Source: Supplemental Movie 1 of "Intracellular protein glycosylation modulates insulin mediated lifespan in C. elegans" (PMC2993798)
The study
The authors use C. elegans mutants to ask whether O-GlcNAc, a sugar added to nuclear and cytoplasmic proteins by the enzyme OGT-1 and removed by OGA-1, plays a part in adult lifespan and other outputs of the insulin-like pathway.

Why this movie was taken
Movement ability is used as a general index of vitality in C. elegans. Adults at day 12 of adulthood were filmed: oga-1(ok1207) null mutant, wild type (N2) and ogt-1(ok1474) null mutant. No fluorescent marker is described; the frames look like plain transmitted-light views of a whole worm. The caption describes three 10-second recordings, ordered left to right as oga-1, wild type, ogt-1. However, the first and last frames each show a single worm in one field, without labels, so the recordings may play one after another, presumably in that order; this is unsure, as is whether the file holds all three. Many frames are repeats. No clock or scale bar is visible in those frames; frame interval and magnification are not given.

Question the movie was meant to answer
How do day-12 adults of the three genotypes move, and do they differ?

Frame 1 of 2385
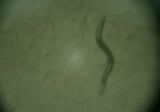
A single adult C. elegans lies in a shallow S, so its body-wall muscles are holding, or last set, opposite bends along its length. A crawling worm makes such bends when excitatory cholinergic motor neurons contract muscle on one side, dorsal or ventral, while GABAergic neurons relax the other. Stretch feedback passes the bend along the body, and the cuticle and internal pressure supply the springiness that turns these waves into thrust. In other work on ageing worms, transmitter release from motor neurons falls first, while muscle responsiveness begins to fail only between about days 11 and 15 (PMC3895751). Movement at adult day 12 therefore tests the chain when the neurons are probably already weaker and muscle may be starting to follow.

The experiment asks whether O-GlcNAc cycling affects that decline: without OGA-1 the sugar cannot be removed, and without OGT-1 it cannot be added. Insulin-like signalling, acting through DAF-16/FOXO, is the suspected link. If the recordings play in caption order, this is the oga-1 mutant.

The lower end is probably the head, since it is blunt and pale, as expected of the pharynx, ahead of the darker, granule-filled intestine; the opposite end tapers like a tail. The body keeps its rounded outline and curvature, with no obvious collapse. One posture cannot separate active crawling from rest, so vigour remains unknown.

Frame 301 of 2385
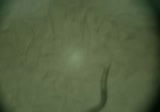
The worm is crawling forward, so its nerve-muscle chain still makes coordinated, propulsive waves. The blunt, pale end leads and the tapered end follows, which supports the earlier guess about head and tail. The mid-body bend stays almost fixed on the substrate while more posterior segments pass through it, until the tail itself rounds it. The bend therefore travels backward along the body about as fast as the body advances, which means little slip. In other work, forward crawling is driven by AVB interneurons and B-type motor neurons, whose proprioception hands each bend to the segment behind.

The anterior swings to one side and then the other, laying down the path the trunk follows, and later makes a deeper turn as the head leaves view. The tail advances over half a body length, pausing briefly early and moving faster later. The pause may be a fluctuation in motor drive. With genotype and timing unsure, this shows preserved crawling, not a genotype effect.

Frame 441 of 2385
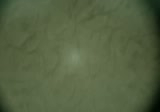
The worm keeps crawling forward at first, with its tail following the route laid down by the trunk. The tapered tip swings from one tilt to nearly in line with the segment ahead as it enters the next bend. This suggests that the posterior-most motor neurons and muscles still take part in the wave, although a passive tail could also be drawn round the bend by the body ahead. The tail gains ground at a fairly steady pace and then slows, perhaps a normal fluctuation in drive.

The worm's disappearance is not a burst of speed. The lawn texture and the tail suddenly shift sideways together, then the texture slides further toward the edge where the animal was leaving, so the plate was probably moved by hand. With only lawn and possibly old crawling tracks now in view, the final frames say nothing about movement, and the exit should not be counted as vigour or paralysis.

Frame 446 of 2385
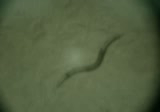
The worm is back in view with its whole body in a shallow S, so its body-wall muscles are holding opposite bends along its length, as a crawling wave requires. It did not get there by crawling: the field went from empty lawn to a whole worm within about five frames, far faster than the earlier tail advance. The lawn around it matches the lawn the worm was leaving just before it went out of view, displaced by most of a field height, so this is almost certainly the same plate and the same animal. The plate was probably moved to recentre it, although a short stretch cut out of the recording would look alike. The tail now lies about a fifth of a body length beyond where it was last well seen, which is what the animal's earlier pace would give, so it probably kept crawling while out of view and little time is missing.

The smooth bends and dark trunk show that the body remains turgid, with no obvious collapse. The pale end beyond a dark spot near the lower end fits the head beyond the pharynx–intestine junction, and the far end tapers like a tail, as before. The step in darkness at mid-body is probably anatomy, such as gut contents or the gonad. One posture cannot show whether the wave is still travelling, so this frame adds little about vigour or genotype.

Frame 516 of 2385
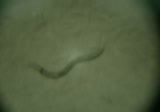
The worm is crawling forward briskly, so its motor circuit is still making propulsive waves. The pale end leads, swings from one side to the other and sets a new bend just behind the head. The neck and front of the trunk then flow into that bend, while the tail follows round the one behind. The animal gains about two-fifths of a body length over some 70 frames, a faster pace than at the start of the recording, and its bends stay nearly fixed on the lawn. The advance is fairly even to the end. The late displacement of the whole body, about a fifth of its length, is shared by the lawn, so it is neither slipping nor backing up.

The dark marks travel with the tissue and so are probably anatomy: the front one would be the pharynx–intestine junction, and the mid-body one a change in gut contents or the gonad.

Proprioceptive coupling between B-type motor neurons would explain how the new bend is passed along. This again shows preserved coordination, but with uncertain genotype and timing, no genotype effect.

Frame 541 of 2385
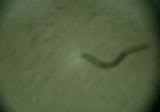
The worm is still crawling forward, slowly, and passing a bend down its body: the pale head now turns away from the front trunk bend, apparently starting the next, opposite curve. The pharynx–intestine junction moves farther ahead of the deepest trunk bend while the tail draws closer to it, a gain of roughly a tenth of a body length. The tail unhooks and ends nearly in line with the segment ahead, as expected when the rear follows the route set by the front, although it may be pulled partly passively.

The much larger displacement of the whole animal, tail end first, is not reversal. The lawn marks move with it, so the plate was probably shifted to keep the worm in view.

Head muscles and their motor neurons probably set the new curve, with proprioceptive B-type neurons passing it backward. The head almost fades against the bright patch of illumination, so its exact bend is uncertain. Coordination remains intact, but speed cannot be read from displacement in the field.

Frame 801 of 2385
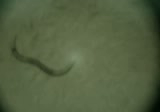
The worm is crawling forward throughout, covering about one body length along its own curved path. The lawn marks stay in place, so this progress is the animal's own work. The head sets each bend by swinging to one side, then the other. That bend stays almost fixed on the lawn while the trunk and finally the tail pass through it, so muscle force is becoming thrust with little slip. The pace is not constant: it drops to less than half for a stretch before the middle and then recovers, without a stop or a reversal. Motor drive therefore fluctuates, and such slowing need not mean a lasting loss.

Late on, the head straightens, then turns sharply at the pharynx–intestine junction. Head motor neurons probably drive this deeper bend, perhaps as the start of a steering turn.

Genotype remains uncertain, and without a timescale this shows well-coordinated crawling, not a comparative speed.

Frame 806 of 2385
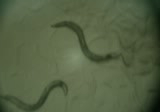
These are now different animals: the recording has cut to a plate with two adults and a lawn full of curved lines, something no worm could produce by crawling in five frames. The switch falls just past one-third of the file, which supports three roughly equal recordings in sequence. If they follow caption order, these are wild-type worms.

Both worms hold opposite bends along the body, so their muscles are set, or were last set, in the pattern that crawling uses. The lower one is sharply hooked at a pale end beyond a dark spot, probably the head beyond the pharynx–intestine junction. By the same cue the upper worm's head may be its pale end, but the thin line continuing from it could be a track or a whip-like tail, so polarity is open.

The curved lines are probably crawling tracks, though who made them, and when, is unknown. Movement cannot yet be compared with the first animal's.

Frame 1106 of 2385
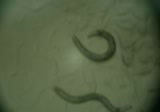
The two worms are now behaving differently. The lower one crawls forward, drawing its trunk and then its tail through bends set by the pale head. It gains about three-quarters of a body length, with little progress for a stretch midway.

The upper worm also goes forward at first, by about half a body length, its head swinging out of a hook into a straight advance. It then reverses by roughly a fifth of a body length: the head withdraws along its path while the tail pushes back out and takes up an opposite bend. The reversal ends well before the interval does. After a short halt the head turns sharply inward, toward the same side as the deep trunk bend, and the tail is drawn in again, so the body becomes almost a ring while the animal is already creeping forward on a new heading. In other work, AVA interneurons and A-type motor neurons drive reversals (PMC5780044), and deep turns often follow to change heading. This is probably such a reorientation, though it has not closed into an omega turn.

The thin line beyond the upper worm's pale end stayed behind, so it is a lawn mark, and that end is the head. If these are wild type, their motor circuits still switch direction as well as crawl; net displacement would underrate the upper worm's vigour.

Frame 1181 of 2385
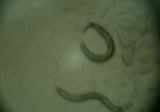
The upper worm keeps crawling forward after its reversal, still bent to one side. The head and the pharynx–intestine junction push outward while the tail is drawn in along the body's curve, a gain of roughly a tenth of a body length. The front trunk straightens and the deep bend settles farther back. The loop is therefore being passed tailward rather than tightened, which weakens the idea that it was heading into an omega turn, although the tail now nearly meets the head.

The head lifts outward, hooks in, lifts again and hooks in once more, faster than the trunk changes. In other work, head motor neurons such as RMD and SMD drive such small swings, superimposed here on a sustained trunk bend. That bend probably carries the worm onto a new heading.

The lower worm gains only a few hundredths of a body length, though its head swings toward the other worm and its posture holds. This looks like low forward drive, but a pause and an age-related decline cannot be told apart here.

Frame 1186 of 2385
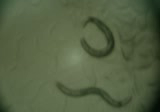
Neither worm makes measurable progress over these few frames. Both move by the same amount and in the same direction as the lawn tracks beside them, so the plate was probably nudged, perhaps to bring the lower worm's head back into full view. This displacement should not be counted as crawling.

Relative to the lawn, the upper worm keeps its near-ring posture, with its head still hooked inward and the gap to its tail essentially unchanged. The lower worm keeps its opposite trunk bends, and its pale head still curves toward the other animal beyond the pharynx–intestine junction. Any head movement is too small to separate from the shift and blur.

Body-wall muscle tone and cuticle stiffness probably hold these shapes together. The interval is too short to show whether the upper worm's forward run has paused, or whether the lower worm's low drive is lasting, so it adds nothing to the comparison of genotypes.

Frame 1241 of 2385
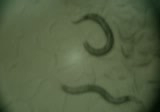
Both worms are crawling forward, each gaining roughly a tenth of a body length relative to the lawn tracks. The upper worm's head first stays hooked inward, bent sharply at the pharynx–intestine junction. It then swings outward and curves the opposite way, while the junction and front trunk move into the bend it made and round it out. The tail is drawn along the curve, so the gap between head and tail widens. The loop is opening into a new wave, which argues further against an omega turn. Head motor neurons probably alternate the bending side, with B-type motor neurons passing curvature tailward.

The lower worm's head leaves its curve toward the other animal, straightens, then dips the opposite way. Its tail barely advances at first and gains most ground late, so its earlier low drive was at least partly a pause, not lasting loss of motor ability. Both animals can still resume propulsion, but this says nothing yet about genotype differences.

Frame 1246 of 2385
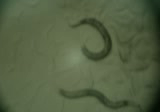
Neither worm makes measurable progress over these few frames. Both are displaced together with the lawn tracks beside them, so the plate was probably nudged again, and this should not be counted as crawling. Any advance of the upper worm's head and pharynx–intestine junction relative to the lawn is about a hundredth of a body length, too small to separate from blur.

The upper worm keeps its broad trunk bend and the opposite curve just begun at its head, with the gap to its tail essentially unchanged. The lower worm keeps its alternating trunk bends and dipped head. Neither posture visibly changes despite the nudge, so there is no sign of an immediate escape or reversal, although a response in touch receptor neurons could take longer to show.

Muscle tone, cuticle stiffness and grip on the lawn probably hold these shapes. The interval is too short to tell whether the forward runs continue, and it adds nothing to the genotype comparison.

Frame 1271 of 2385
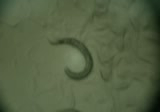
The upper worm is still creeping forward while its head builds a bend opposite to the trunk's. Relative to the lawn tracks, the pharynx–intestine junction moves ahead and the tail is drawn in, each by only about two to four hundredths of a body length. The broad trunk bend stays fixed on the lawn, so the body slides through it with little slip.

The head, which had only just begun its opposite curve, turns its tip farther outward and largely holds it there, apart from one blurred moment during plate movement. Head motor neurons are probably switching contraction to the opposite set of muscles, but this curve has not yet spread into the trunk. The head thus moves more readily than the body advances, as it did earlier.

The lower worm leaves view except for the crest of its trunk bend, because the plate was moved, probably to centre the other animal. That crest keeps its place on the lawn, and any advance is too small to separate from blur, so the exit is neither crawling nor paralysis.

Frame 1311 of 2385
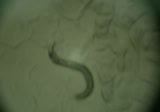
The upper worm has picked up speed and is passing its new bend from head to trunk, so the curve that had been confined to the head is now part of a propelling wave. Relative to the lawn tracks, the pharynx–intestine junction advances and the tail is drawn in, each by roughly 10–15% of a body length. Progress is slight at first, then steadier, which suggests that the earlier creeping was a temporary dip in drive.

The head bends sharply outward at the junction, and the front trunk straightens and flows into that curve. The older, opposite bend stays nearly fixed on the lawn while more posterior body slides through it, opening the near-ring into an S. B-type motor neurons probably relay the curvature tailward by proprioception. This run clearly did not end in an omega turn.

The late displacement shared with the lawn is another plate shift. The head's outline looks doubled, so the exact nose direction is uncertain. Only a sliver of the lower worm shows at first, and none after the late plate shift, so it cannot be assessed.

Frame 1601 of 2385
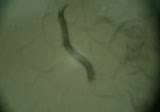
The upper worm has settled into a sustained forward run, covering most of a body length relative to the lawn without a visible reversal. The tail keeps a fairly steady pace until near the end, when the advance becomes slight, so drive still fluctuates. The sideways and vertical shifts shared with the lawn in the second half are plate movements.

The head swings to alternate sides, and the trunk slides through each curve as it forms. The curves are not held perfectly still: they drift sideways by about a third of a body width as they flatten, so the path is followed more loosely than the first animal followed its own. The deep bend left from the near-ring passes off the tail and shallower bends follow it, so the animal has finished its turn and holds a straighter course. Head motor neurons probably alternate sides while B-type motor neurons relay curvature tailward.

The doubled head outline recurs and travels with the tissue, so it is probably the two edges of the pale head rather than blur. The lawn still matches, so there is no cut yet and this worm, presumably wild type, remains capable of vigorous crawling.

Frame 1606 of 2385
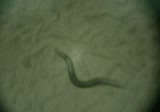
This is almost certainly a different animal. The recording cuts from the forward-running worm on a lightly marked lawn to a worm in another posture on a rougher, more track-filled lawn, which no crawling could produce in five frames. The switch falls just past two-thirds of the file, further supporting three roughly equal recordings. In caption order, this is the ogt-1 mutant, which cannot add O-GlcNAc to nuclear and cytoplasmic proteins.

The worm's body-wall muscles hold, or last set, a deep mid-body bend with shallower opposite curvature on either side, a shape compatible with a crawling wave. The smooth outline shows no obvious collapse. The blunter end beyond a dark band is probably the head ahead of the pharynx–intestine junction, and the finely tapered end the tail, though the bright illumination patch lightens the body near the band. The posture does not visibly change after the cut, so neither motor drive nor a genotype effect can be judged yet.

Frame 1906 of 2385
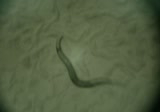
The worm is crawling forward, but only slowly, so its motor circuit still makes a working wave at what looks like low drive. The pharynx–intestine junction advances by roughly a tenth of a body length over a stationary lawn, in small uneven steps with little gain midway. The leading end confirms which end is the head. The deep mid-body bend stays almost fixed on the lawn while darker intestine slides through it, so little thrust is lost to slip. The rear flattens its curve, but the tail tip fades into a faint line that may be a track.

The head is livelier: its tip flicks to the opposite side, the head lines up with the straightening front trunk, and finally it curves strongly at the junction. Head motor neurons are probably starting a new bend that B-type neurons have not yet passed tailward.

The first two recordings showed runs several times longer over similar frame counts, but also pauses. If this is ogt-1, lower vigour is possible, but one animal and a short stretch cannot separate it from a temporary lull.

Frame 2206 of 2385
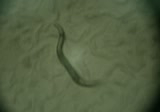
The worm is still crawling forward slowly, and the head bend that had not yet spread is now part of the body wave. The pharynx–intestine junction passes through that bend and the front trunk follows, while the bend stays nearly fixed on the stationary lawn. B-type motor neurons probably relay it by proprioception. Darker intestine also slides through the older mid-body bend and the rear is drawn in, so muscle force still becomes thrust with little slip.

The junction advances by roughly 15% of a body length, stalling briefly early and then progressing steadily. The head straightens from its hook and later curves the opposite way, completing a slow change of side.

Low drive has now lasted about 600 frames, which makes a brief lull less likely; the earlier animals made much longer runs in half as many. If this is ogt-1, it fits slower movement with preserved coordination. Whether neurons, muscle or behavioural state set this pace is unknown, and one animal cannot establish a genotype effect.

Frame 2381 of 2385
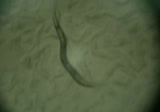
The worm is still crawling forward slowly. The pharynx–intestine junction gains just under a tenth of a body length over a lawn that is still apart from a slight plate movement at the very end, stalling briefly midway, while the rear is drawn in. The head loses its sideways hook and ends nearly in line with the front trunk, though a faint track hides its tip. Behind it, the front bend passes tailward along the body. Parts of the front trunk also shift sideways by about a quarter of their width as the bends become shallower, so the path is followed closely but not perfectly. Muscle activation there is probably weakening or changing side.

This animal gained only about a third of a body length in its whole recording. The first animal and one in the second recording gained most of a body length or more in under 300 frames. If caption order holds, ogt-1 moves slowest but stays coordinated; oga-1 and wild type cannot be ranked. Lost O-GlcNAc addition could reduce neuromuscular drive, but one animal cannot separate this from individual ageing or behavioural state.

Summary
Crawling begins when the head bends. Motor neurons and body-wall muscles pass that curve tailward, and the lawn's resistance turns it into thrust; proprioceptive B-type neurons are the known relay.

The movie is probably three sequential recordings, cut just before frames 806 and 1606; without a clock, times are frame numbers.

In the first (presumed oga-1), one worm crawled forward with little slip and left view by 441, through crawling and a plate shift. By 446 the same lawn, and almost certainly the same worm, was back in view. It gained about half a body length by 541 and one more by 801, slowing midway without stopping.

In the second (presumed wild type), one of two worms ran about half a body length, reversed by about a fifth, then turned its head inward and curled almost into a ring by 1106 while already creeping forward. It opened into an S by 1311 and covered most of a body length by 1601. The other gained about three-quarters of a body length by 1106, nearly stalled, resumed, and left view after 1246 through plate shifts.

In the third (presumed ogt-1), one worm crawled slowly but coherently, gaining about a third of a body length over 1606–2381.

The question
Partly. All the worms filmed could crawl forward in coordinated waves. If caption order holds, ogt-1 was slowest: about 0.045 body lengths per 100 frames, against roughly 0.2–0.4 averaged over longer stretches for the others. oga-1 and wild type both made long runs (446–801; 1311–1601) and cannot be ranked. Wild type also paused and reversed (806–1241), so its net displacement understates its ability.

The slow third animal fits reduced vigour without O-GlcNAc addition, but does not establish it. The genotype order is inferred, frame interval and magnification are unknown, plate movements disturb displacement, and only one, two and one worms were filmed. Individual ageing could explain the difference, and so could behavioural state: the worms appear to be on a bacterial lawn, and in other work insulin-receptor mutants move slowly on food from preference rather than inability (PMC4656132). The movie says nothing about mechanism.

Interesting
1. The presumed ogt-1 worm was slow, yet still passed bends tailward (1906–2206). Pace may fail before coordination, through weak command drive, weak muscle or a dwelling state. In other work, ogt-1 null young adults swim at a wild-type rate (PMC8604358) and ogt-1 males crawl at wild-type speed (PMC9710795), so a real deficit here would probably be age-dependent rather than present from the start. I am fairly sure of the pattern but not the cause. Tests: track many worms at several ages, off food and after touch, image AVB and muscle calcium, and restore OGT-1 in neurons or muscle separately.

2. The head stayed active while the trunk advanced little, in one presumed wild-type worm (1106–1181) and the presumed ogt-1 worm (1606–1906). Head circuits may outlast trunk drive with age, or this may be ordinary foraging; I am moderately sure of the pattern. Test: measure head and trunk curvature separately at several ages and genotypes.

3. A presumed wild-type worm reversed and curled, then opened into a run without an omega turn (806–1311). Reorientation circuits may persist at this age. The lawn did not move before or during the reversal, so a visible plate shift did not trigger it, but the second worm or an unseen disturbance could have. Test: film isolated, untouched worms and score reversals and turns by age.

